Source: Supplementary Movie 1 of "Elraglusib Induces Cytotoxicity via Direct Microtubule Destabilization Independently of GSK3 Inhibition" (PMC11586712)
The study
The authors ask how elraglusib (9-ING-41), a small molecule developed as an ATP-competitive inhibitor of the kinase GSK3 and now in cancer trials, acts on human cancer cells, and whether its effects depend on GSK3. They compare it with other GSK3 inhibitors and with known microtubule drugs.

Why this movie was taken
It is part of the live imaging used to follow individual cells through division and to score the duration and outcome of mitosis. The cells are U2OS (human osteosarcoma line) expressing H2B-GFP, which labels chromatin, and mCherry-α-tubulin, which labels microtubules. The medium was replaced with medium containing 1 µmol/L elraglusib immediately before imaging; a separate movie shows the 0.1% DMSO control. This file is a single greyscale panel with no channel label; it is most likely the H2B-GFP channel. Widefield microscope, 20× air objective, 37°C, one image every 5 min for about 24 h (283 frames in the file); no clock is printed. Scale bar 100 µm.

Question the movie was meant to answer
How do cells and their chromosomes progress through mitosis in the presence of the drug, how long does it take, and what becomes of the cells?

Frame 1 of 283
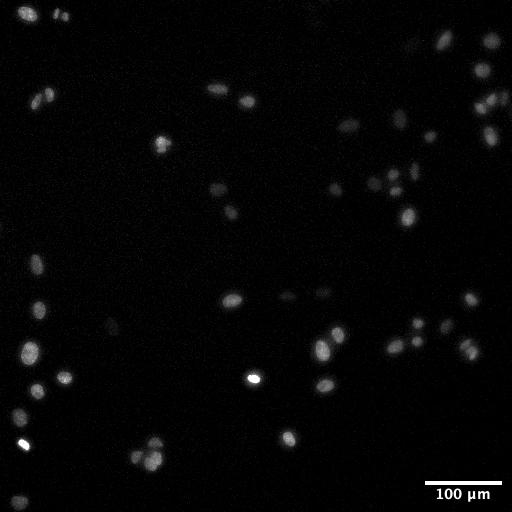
These U2OS osteosarcoma cells carry GFP-tagged histone H2B in their nucleosomes, and the signal fills discrete nuclei and leaves the cytoplasm dark, as expected if this is the H2B channel. Chromatin compaction therefore reports cell-cycle stage, while the spindle itself goes unseen. Normally, chromosomes condense, attach to spindle microtubules through kinetochores and align at the metaphase plate. Unattached kinetochores keep the spindle assembly checkpoint on, holding back APC/C; once all are attached, cohesin is cleaved and sisters separate, usually within about an hour of mitotic entry. The experiment asks whether elraglusib disturbs this sequence. A drug that impairs microtubules or chromosome alignment should prolong the condensed state, and cells might then missegregate, slip out undivided or die.

Drug has only just been added, so this is essentially the starting population. Most cells are in interphase, with smooth oval nuclei whose differing brightness probably reflects variable H2B-GFP expression more than DNA content. Several close pairs of small, matched nuclei are probably recent daughters, suggesting the culture was cycling. Two compact, intensely bright bodies contain highly condensed chromatin, perhaps metaphase plates, although dying cells can look similar. One clustered, lobed nucleus shows that some irregularity predates the treatment, unsurprising in this chromosomally unstable line.

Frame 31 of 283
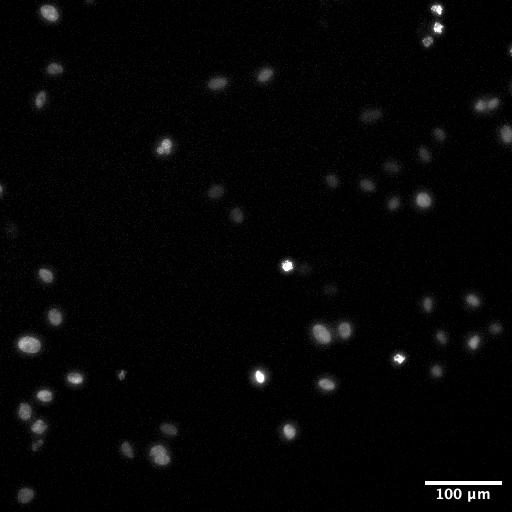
Cells are entering mitosis normally but, once condensed, are not completing it: over these 2.5 h at least six nuclei compact into bright, ragged chromatin masses. A dim cell left of centre and one in the upper-right group condensed within the first 50 min and remain condensed about 100 min later; two neighbours of the latter followed within roughly another 50 min. None of these cells shows a clean metaphase bar or paired anaphase masses in the sampled frames. Probably some chromosomes lack stable bipolar attachment, keeping the checkpoint on, but the unseen spindle leaves the cause open.

The lower-left cell, whose bar-like chromatin confirms that it was in metaphase, left mitosis after about 75–100 min. It apparently produced one larger nucleus and a dim, fragmented one, suggesting unequal segregation with micronuclei. The other bright body noted earlier stays smooth and compact throughout, so it is more likely pyknotic than in metaphase, though long arrest remains possible.

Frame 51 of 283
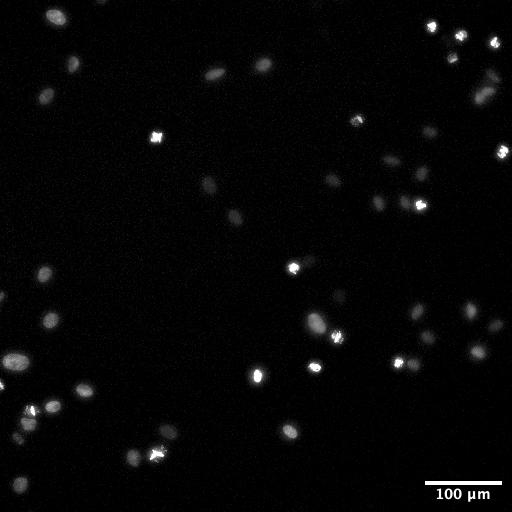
Mitotic entry continues, but exit has nearly stopped, so arrested cells accumulate. At least eight more nuclei condensed over these 100 min, including both the clustered, lobed nucleus and the large one in the lower left, and none visibly separates into two daughters. Entry looks brisk: the small partner of the large central nucleus went from early condensation to ragged prometaphase within about 15 min. The upper-right trio remains condensed, its first member now for roughly 200 min or more, supporting sustained checkpoint signalling.

Several cells, including the large lower-left one, have a dense central mass or short bar with chromosomes stranded around it. Most chromosomes may have gathered while others failed to congress, which suggests a partly working spindle rather than none. Branched masses elsewhere could reflect multipolar or disorganised spindles, but tubulin imaging is needed.

The dim cell left of centre vanished within a single 5 min step after about 165 min or more of condensation, its chromatin still compact in the frame before. Such an abrupt loss fits a rounded, weakly attached cell floating off or out of focus; slippage should have left decondensing chromatin to see.

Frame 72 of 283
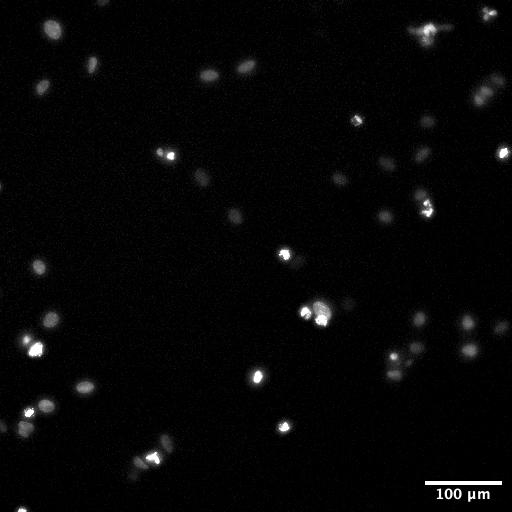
The arrest is starting to give way, but cells leave mitosis abnormally. The upper-right trio, whose first member had been condensed for at least about 220 min, broke into several separate chromatin clumps within roughly 20–35 min. These then dimmed and spread into a lobed cluster with long arms as chromatin decondensed and the cells probably flattened. Their former fourth neighbour has also split into clumps that remain bright. Near the right-hand interphase group, another arrested cell yielded a small bright body and a dim fragment. So the halt in exit was a delay.

Several clumps per cell suggest multipolar pulling or scattered chromosomes, rather than slippage with chromatin in one mass; tubulin is needed to decide. The cross-shaped mass at upper left became smooth, unequal round bodies, either missegregated nuclei or apoptotic fragments.

Entry continues: the very large left-hand nucleus apparently condensed within about 15 min. Many others remain arrested, including the cell with a short bar and stranded chromosomes. The smooth central-lower body is still unchanged, favouring pyknosis.

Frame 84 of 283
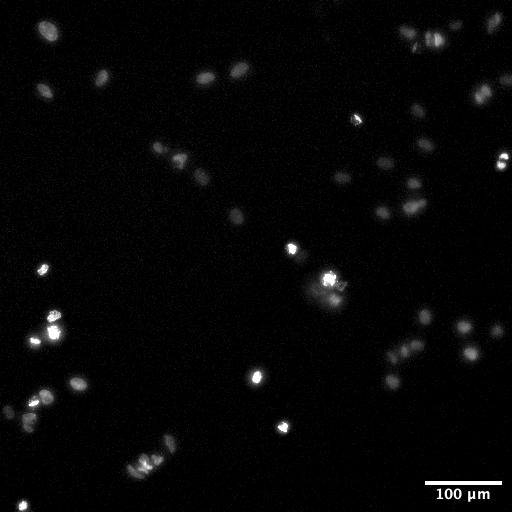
Arrested cells are now leaving mitosis by different routes, and most re-form abnormal nuclei. At the right edge, one compact mass split within about 10 min into two bright, similar masses, an anaphase-like separation, so at least one drug-treated cell can still pull its chromatin apart in two directions. The branched lower-left mass instead broke into several pieces. A clumped cell in the right-hand group gathered into one elongated mass, then decondensed over about 20–30 min into a single lobed nucleus, consistent with slippage or failed separation.

The smooth upper-left bodies have dimmed into unequal, irregular nuclei, which favours missegregation over the apoptosis considered earlier. The small bright body in the lower right-hand group also decondensed.

Entry continues: the large central nucleus condensed within about 10 min, and two left-hand nuclei followed late in this hour. The two neighbours of the central cell abruptly blurred and shifted; detachment, death or defocus are possible. The cell with a bar and stranded chromosomes remains arrested, probably because unaligned chromosomes keep checkpoint signalling active.

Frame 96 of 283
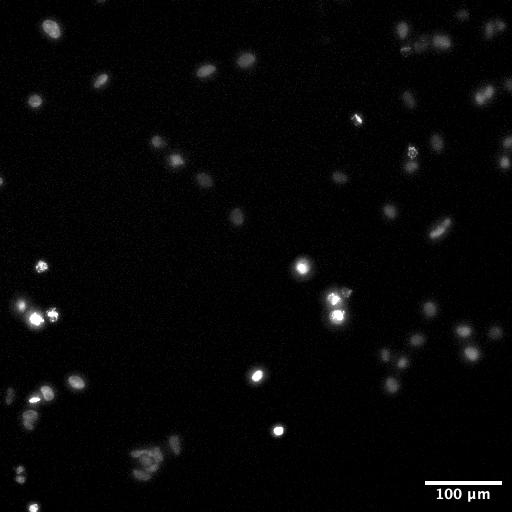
Mitotic exit is now producing both separated and multilobed nuclei, while other cells remain blocked. The right-edge pair moved apart and decondensed into two slightly unequal nuclei within about an hour, supporting the anaphase reading; whether cytokinesis followed cannot be seen. The broken lower-left mass instead faded into a crowded cluster of lobes, probably because nuclear envelopes re-formed around scattered chromosome groups. The single lobed nucleus in the right-hand group stretched out abruptly after about 40 min, probably as its cell respread.

A right-hand interphase nucleus condensed within about 10 min, then formed a ragged ring of chromosomes, so entry persists. One blurred neighbour of the central cell reappeared as bright, condensed chromatin, favouring mitotic rounding over the death considered earlier.

The cell with stranded chromosomes remains arrested, now for about five hours. Near the lower left, another cell condensed for just as long has a cleaner bar, suggesting some can still align most chromosomes. The bright body above the central group became smooth, then abruptly shifted and blurred; detachment or death is possible.

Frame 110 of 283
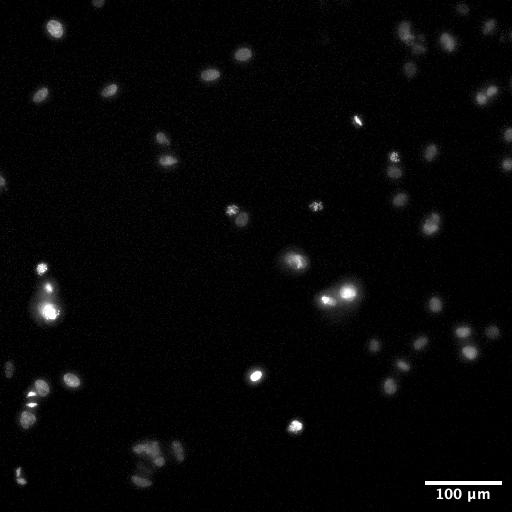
At least one drug-treated cell now completes a clean chromosome separation. The lower-left cell with the neater bar held it for about 55 more minutes, then split it within 5–10 min into two thin, parallel, similarly bright masses: a bipolar anaphase, about six hours after it condensed. Its spindle can evidently biorient most chromosomes and satisfy the checkpoint, strengthening the view that the drug impairs alignment without abolishing spindle function. The long-arrested cell with stranded chromosomes now has a tidier bar with few outliers. Late congression is probable, but no anaphase has followed after more than six hours of arrest.

Two dim interphase nuclei in the upper centre condensed into ragged prometaphase chromatin within about 35 min, and the ragged-ring cell remains unaligned, so entry still feeds the delayed population.

The blurred body above the central group briefly resolved into a dense mass beside dimmer, ragged chromatin. The faint interphase nucleus that had lain against it is gone, so the ragged chromatin is probably that neighbour entering mitosis, and the dense body's own state stays open. The central cells still hold dense chromatin, though defocus obscures their fate. The stretched right-hand nucleus shortened again but stays lobed, so respreading changed its outline without resolving its abnormal structure.

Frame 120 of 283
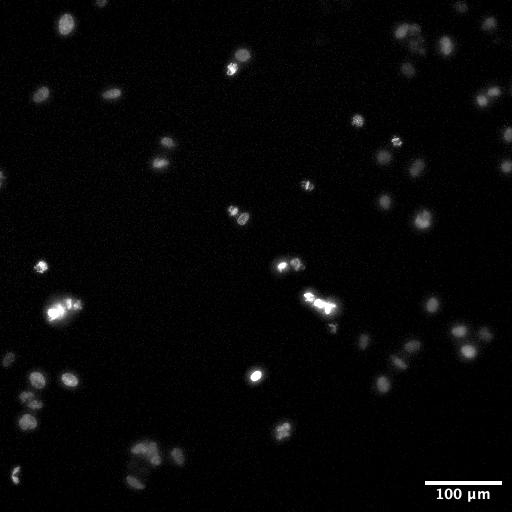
The clean anaphase has now led to mitotic exit: the lower-left cell's two chromatin masses dimmed within about 10–15 min and decondensed into a close, similarly sized pair of slightly irregular nuclei. APC/C activation and nuclear re-formation therefore still work here. By contrast, the clumped cell near the bottom centre faded gradually into one cluster of about four lobes without separating into two, probably re-forming envelopes around scattered chromosome groups.

Alignment remains slow. Two prometaphase cells right of centre now gather chromatin into short bars with outlying chromosomes. The long-arrested bar has become a ragged disc without anaphase; its plate may have rotated face-on or lost alignment.

Entry continues: an upper-central interphase nucleus condensed and shifted toward its neighbour within about 10 min, fitting rapid mitotic rounding. A central nucleus has gained a sharp rim and coarser texture, suggesting prophase.

The blurred central bodies resolve into bright clumps that rearrange between frames, plus a dim fragment. These are probably loosely attached rounded cells with condensed chromatin; some may be dying.

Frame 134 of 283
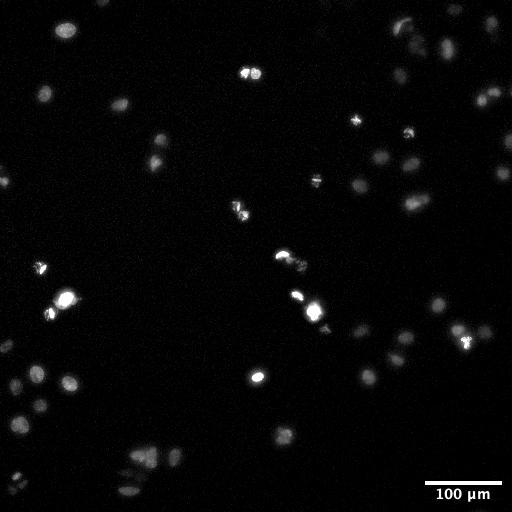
The drug-treated population still enters mitosis but struggles to align its chromosomes. The central nucleus suspected of prophase had condensed within about 10 min, confirming that reading. Late in this 70 min interval, a right-hand interphase nucleus and the second upper-central nucleus also condensed, each within roughly 10 min.

A cell just right of centre sharpened its plate but keeps chromosomes stranded on both sides. Such a picture suggests a working bipolar spindle with failed congression, leaving some chromosomes near the poles and probably the checkpoint active; no anaphase followed. Its upper-right neighbour instead lost its bar for a ragged arc, through rotation or lost alignment.

At the lower-left edge, V-shaped condensed chromatin broke within about 15–25 min into three separate masses that dimmed, suggesting tripolar segregation. The clean anaphase daughters nearby moved from about 15 to 40 µm apart, supporting completed cytokinesis.

The bright central bodies became smoother and denser, making death more plausible, though overlapping rounded cells could look similar.

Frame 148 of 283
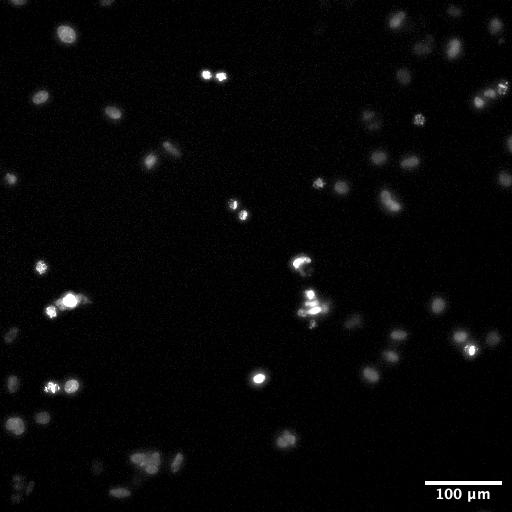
The longest-arrested cell finally separates its chromatin. The cell that had kept stranded chromosomes turned from a cross-shaped disc to a clean bar, then split within about 5 min into two compact, similar masses about 12 µm apart, roughly 8.4 h after it condensed. The earlier disc was therefore probably its plate seen face-on. The masses dimmed over about 25 min, one opening into an arc on the way, and settled into two faint neighbouring nuclei, so a late bipolar anaphase is likely, perhaps with some uneven segregation. The lower-left cell's three masses have instead faded into a cluster of small nuclei.

The plate cell right of centre held its bar for about 35 min, then tilted and became a ragged star without anaphase. Rotation could explain this, but lost alignment is also possible, perhaps through cohesion fatigue, when prolonged spindle pulling separates sister chromatids early, as reported after extended metaphase arrest in human cells (PMC3149067). Its upper-right neighbour, the former ragged ring, is now a ragged rosette, still arrested.

Entry continues: a lower-left nucleus condensed after about 35–45 min and is already ragged, and another condensed at the right edge. The upper-central pair drifted about 50 µm while condensed, consistent with weakly attached rounded cells.

The smooth central body resolved into several bright clumps within 10 min, so overlapping mitotic cells remain as plausible as death.

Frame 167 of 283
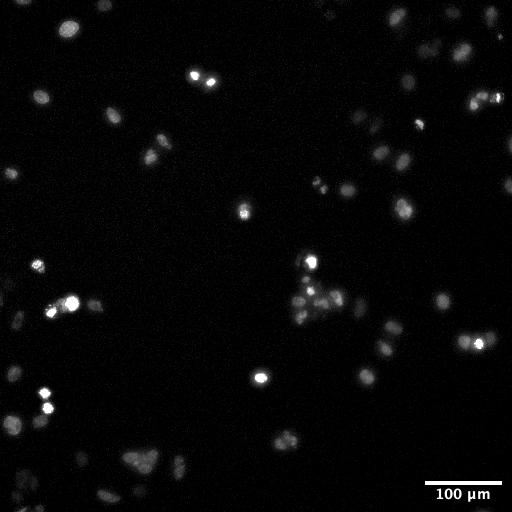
Several long-blocked cells are now leaving mitosis. The central bright clumps dimmed over roughly 45–60 min and spread into a crowd of small, separate nuclei and lobes. That decondensation corrects my suspicion that they were dying: most were probably mitotic cells re-forming envelopes around scattered chromosome groups. The compact body just above them stays condensed.

The right-of-centre plate cell regained a short bar after its star-like phase, then split within about 15 min into ragged clumps that dimmed. Rotation or temporary misalignment therefore fits better than irreversible cohesion fatigue. Anaphase came after about five hours of condensation, and its uneven masses suggest missegregation. The two faint nuclei of the cell that waited more than eight hours are now about 23 µm apart, so it may have divided.

Alignment remains incomplete elsewhere. The right-edge cell formed a plate with chromosomes stranded on both sides, probably near the poles, while the rosette near the upper-right group drew into a short, thick bar without anaphase. Entry persists too, as the lower-left interphase neighbour condensed within about 15 min.

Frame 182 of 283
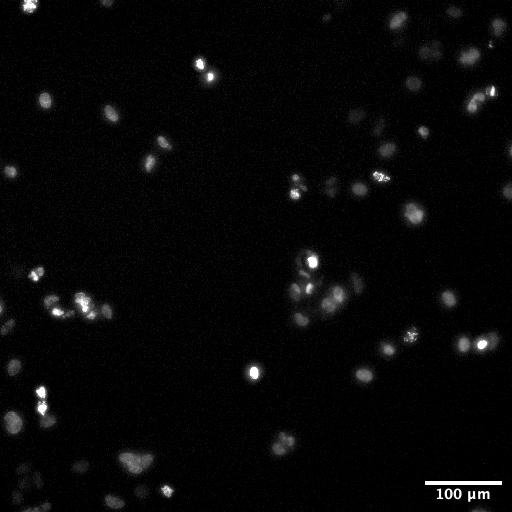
Several blocked cells give way over these 75 min, mostly by scattering their chromatin. In the left-hand group, the large dense mass elongated, broke into several clumps within about 15 min and then dimmed over 20–35 min. Its ragged neighbour and the cell above it likewise became unequal bodies, suggesting multipolar or misplaced segregation before nuclear re-formation. The two condensed cells above the central group, overlapping and partly out of focus at first, moved about 60–70 µm together within about 10 min, probably because rounded cells attach weakly. One came back into focus with its chromatin already in two masses that then dimmed, while its partner stays dense. By contrast, the former rosette below the upper-right group, condensed for about seven hours, elongated and fragmented, then rounded up and dimmed into one small nucleus, fitting failed separation.

The right-edge plate, earlier flanked by stranded chromosomes, has tightened into a cleaner bar, so late congression remains possible, though no anaphase has followed.

Entry continues many hours after drug addition: three interphase nuclei, two right of centre and one near the bottom, condensed within about 10 min each. The upper-central and lower-left pairs remain condensed. The right-of-centre plate cell's clumps have faded into dim, adjoining lobes, confirming mitotic exit.

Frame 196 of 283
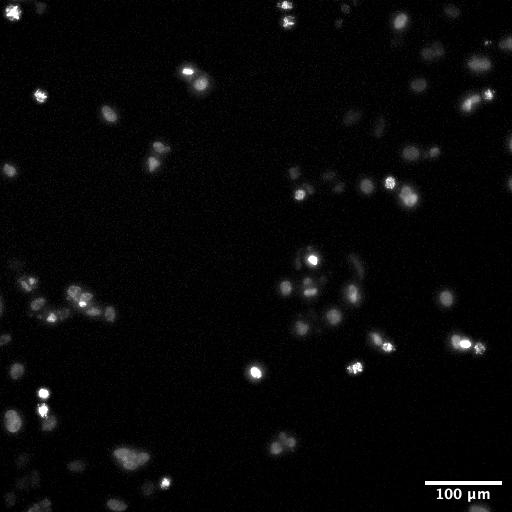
The population still cycles into the drug's mitotic block. An upper-left nucleus, the one near the lower right-of-centre pair and the dim nucleus in the right-hand group each condensed within about 15 min, late in this 70 min, and all are already ragged. The two right-of-centre cells that condensed earlier drew their scattered chromosomes into tighter clusters, but neither formed a clear plate, so alignment remains slow.

The upper-central pair, condensed for about 5 and 6.5 h, now looks unequal. One faded to a smooth, rounded disc inside a broad halo, with no visible separation. Slippage would dim chromatin too, but the halo points to a rounded cell lifting out of focus, so its state is uncertain. Its partner, still in focus, tightened into a bar, so most of its chromosomes have probably aligned late.

The right-edge plate became a star without anaphase, through rotation or lost alignment. The former rosette's single small nucleus below it has faded further, with a faint fragment beside it. The left-hand clumps decondensed into several small nuclei, supporting scattered segregation, while the lower-left pair stays condensed.

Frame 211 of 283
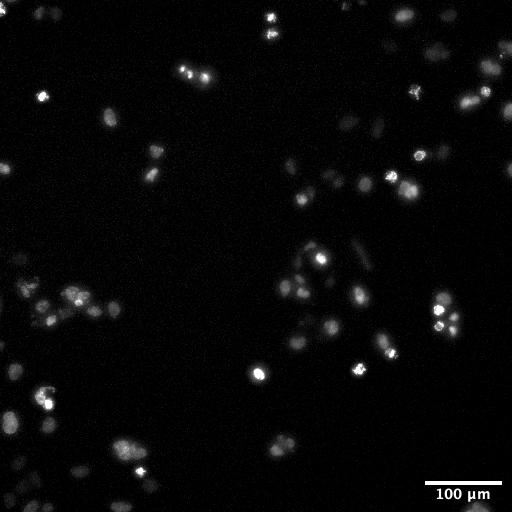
Some drug-treated cells still pull their chromatin apart, though late. The upper-central cell that had tightened into a bar held it for about 55 min, then split it within 5–10 min into two compact, similar masses about 12 µm apart. It had been condensed for about 7.4 h, so prolonged arrest need not end in slippage; its spindle probably biorients enough chromosomes eventually. The masses have not dimmed in the 15 min since, so mitotic exit is not yet shown. Its blurred partner now has a small bright core within a halo, probably condensed chromatin coming back toward focus.

In the lower right-hand group, another dense mass, condensed for about six hours, divided within about 15 min into two similar masses that dimmed as the cell left mitosis. By contrast, one lower-left cell's chromatin opened over roughly 25 min into a fading arc of lobes, again suggesting scattered segregation.

Entry continues: an oval nucleus in the right-hand group and two upper-right nuclei each condensed within about 15 min, two of these cells now showing ring-shaped or branched chromatin. The lower right-of-centre pair remains ragged, so alignment is still slow.

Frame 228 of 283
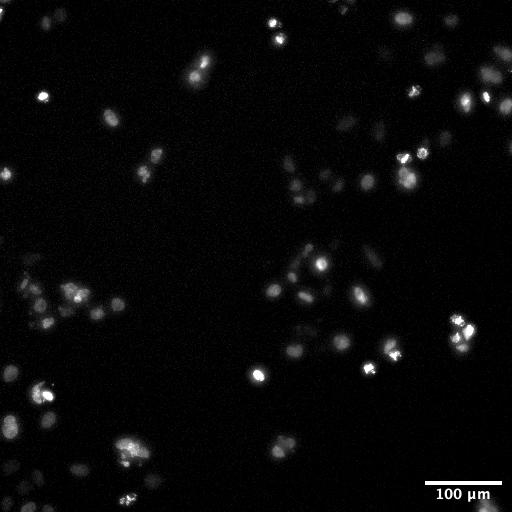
Entry, slow alignment and faulty exit still run side by side. The bottom cell, probably the one condensed about 3.5 h ago, broke from a compact mass into scattered pieces within about 15 min; within another 30 min most had dimmed into or beside the neighbouring lobed nucleus, again suggesting missegregation. Meanwhile, a bottom-edge nucleus and the upper one in the lower right-hand group condensed within about 15–25 min and are already ragged.

One cell at the right edge of the upper-right group has drawn its rosette into a clean bar over these 85 min, so its spindle probably aligned most chromosomes. The lower right-of-centre pair remains ragged after hours, probably with unattached kinetochores sustaining the checkpoint.

The upper-central cell's two masses stayed side by side and compact for about 90 min, then blurred together as the cell left focus at the end. After a normal anaphase chromatin should decondense much sooner, so its chromatin may have parted without the cell leaving mitosis, for example through early loss of cohesion. Its neighbour keeps its bright core inside a halo, leaving its fate unclear.

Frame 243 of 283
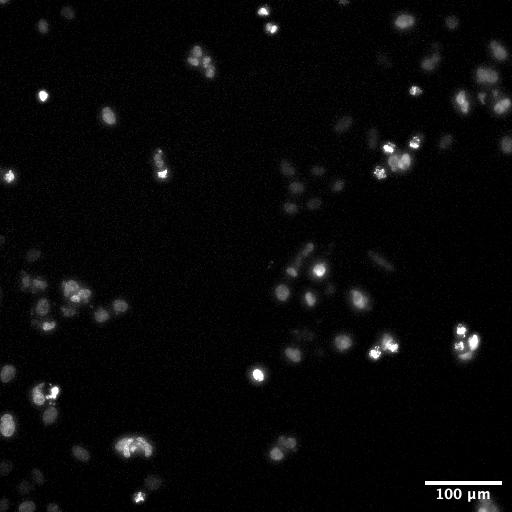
The block still ends in different ways, and one cell now divides cleanly. The right-edge cell that had formed a bar split it within about 5–10 min into two similar masses, about 7.5 h after it condensed; these dimmed by the end into separate small nuclei about 18 µm apart. Bipolar attachment and checkpoint release therefore remain possible this late in the exposure.

The upper-central pair resolves: its blurred chromatin came back as three compact bodies, the two split masses and the neighbour's single one, and all decondensed together within about 30 min into two neighbouring clusters of lobes. The neighbour was therefore still condensed, not dead, after about 8.6 h. The split masses stayed compact for more than two hours after parting, so they probably separated well before mitotic exit; loss of sister cohesion during long arrest is known from other human cells (PMC3149067), but a distorted spindle could also explain it.

The bottom cell's pieces settle into an arc of lobes. In the lower-left pair, the remaining compact mass, condensed for nearly eight hours, abruptly became ragged with stray fragments, so its outcome is open.

Entry continues: an interphase nucleus beside the upper-right group condensed within about 15–20 min. A lobed left-hand nucleus became brighter and angular but did not shrink into ragged chromosomes, so a shape change is likelier than mitosis.

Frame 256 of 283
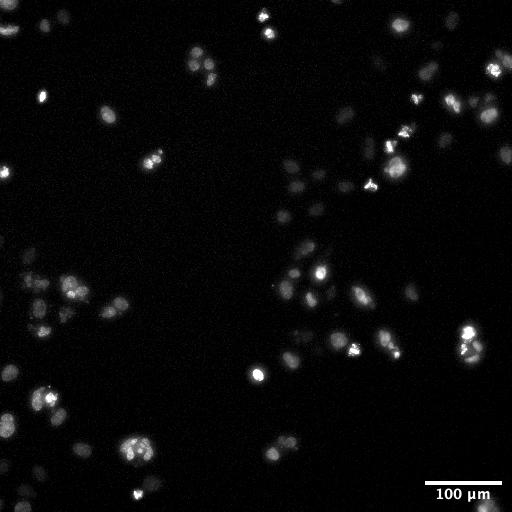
Some blocked cells now show chromosome arrangements that point to multipolar spindles. Beside the upper-right group, a ragged rosette drew into a three-armed plate over roughly 20–45 min and stayed condensed without anaphase. Chromosomes balanced between three poles would form such a shape, so this is stronger support than scattered exit clumps alone, although tubulin would have to confirm it. The bar-like cell above it also remains arrested.

Two delays end without clean division. The lower-left mass, condensed for more than eight hours, drew in its stray fragments and dimmed toward a compact, lobed body, probably slippage or failed separation. One of the lower right-of-centre pair broke into pieces within about 30 min, some six hours after condensing, and is fading into lobes; its partner shifted but remains ragged. The upper-central clusters and the bottom arc have rounded into distinct small nuclei, consistent with separate envelopes around missegregated groups.

An upper-right nucleus condensed within the last 10–20 min. It descends from the trio that scattered its chromatin about 16 h ago, so a cell that left mitosis abnormally can complete another interphase and enter mitosis again. A dim, elongated nucleus shortened while travelling about 60 µm, so interphase motility apparently persists.

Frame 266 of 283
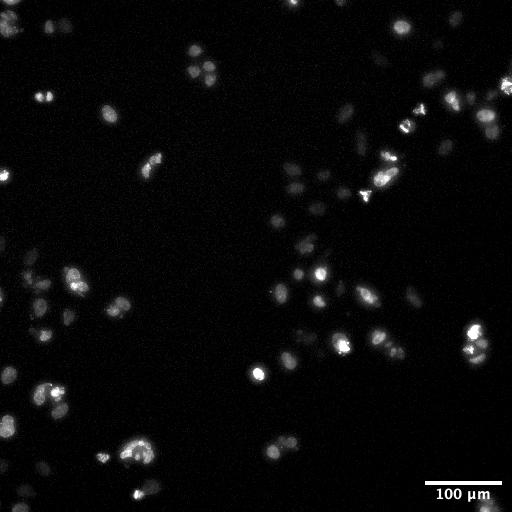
Late in the exposure, the same blocked population still yields both bipolar and multipolar-looking mitoses. The upper-left cell, perhaps the one that condensed nearly six hours ago, split its compact chromatin within about 10 min into two similar masses about 13 µm apart. Its checkpoint was probably satisfied late; whether the daughters separate is still unknown.

The three-armed plate beside the upper-right group has kept its form for all 50 min, so chromosomes probably remain held between three poles, and a neighbour above now looks similar. The nearby rosette opened into a ring. The bar-like cell between them shifted and broke into uneven bright clumps, then looked bar-like again; rotation or faulty anaphase could explain this.

One fading lower right-of-centre cell has decondensed into lobes, confirming abnormal exit, while its partner, now against a neighbouring nucleus, stays condensed. Entry persists: a lower-left interphase nucleus became ragged condensed chromatin within about 10 min. The two condensed cells at the top drifted toward or beyond the field edge, so their outcomes may be lost.

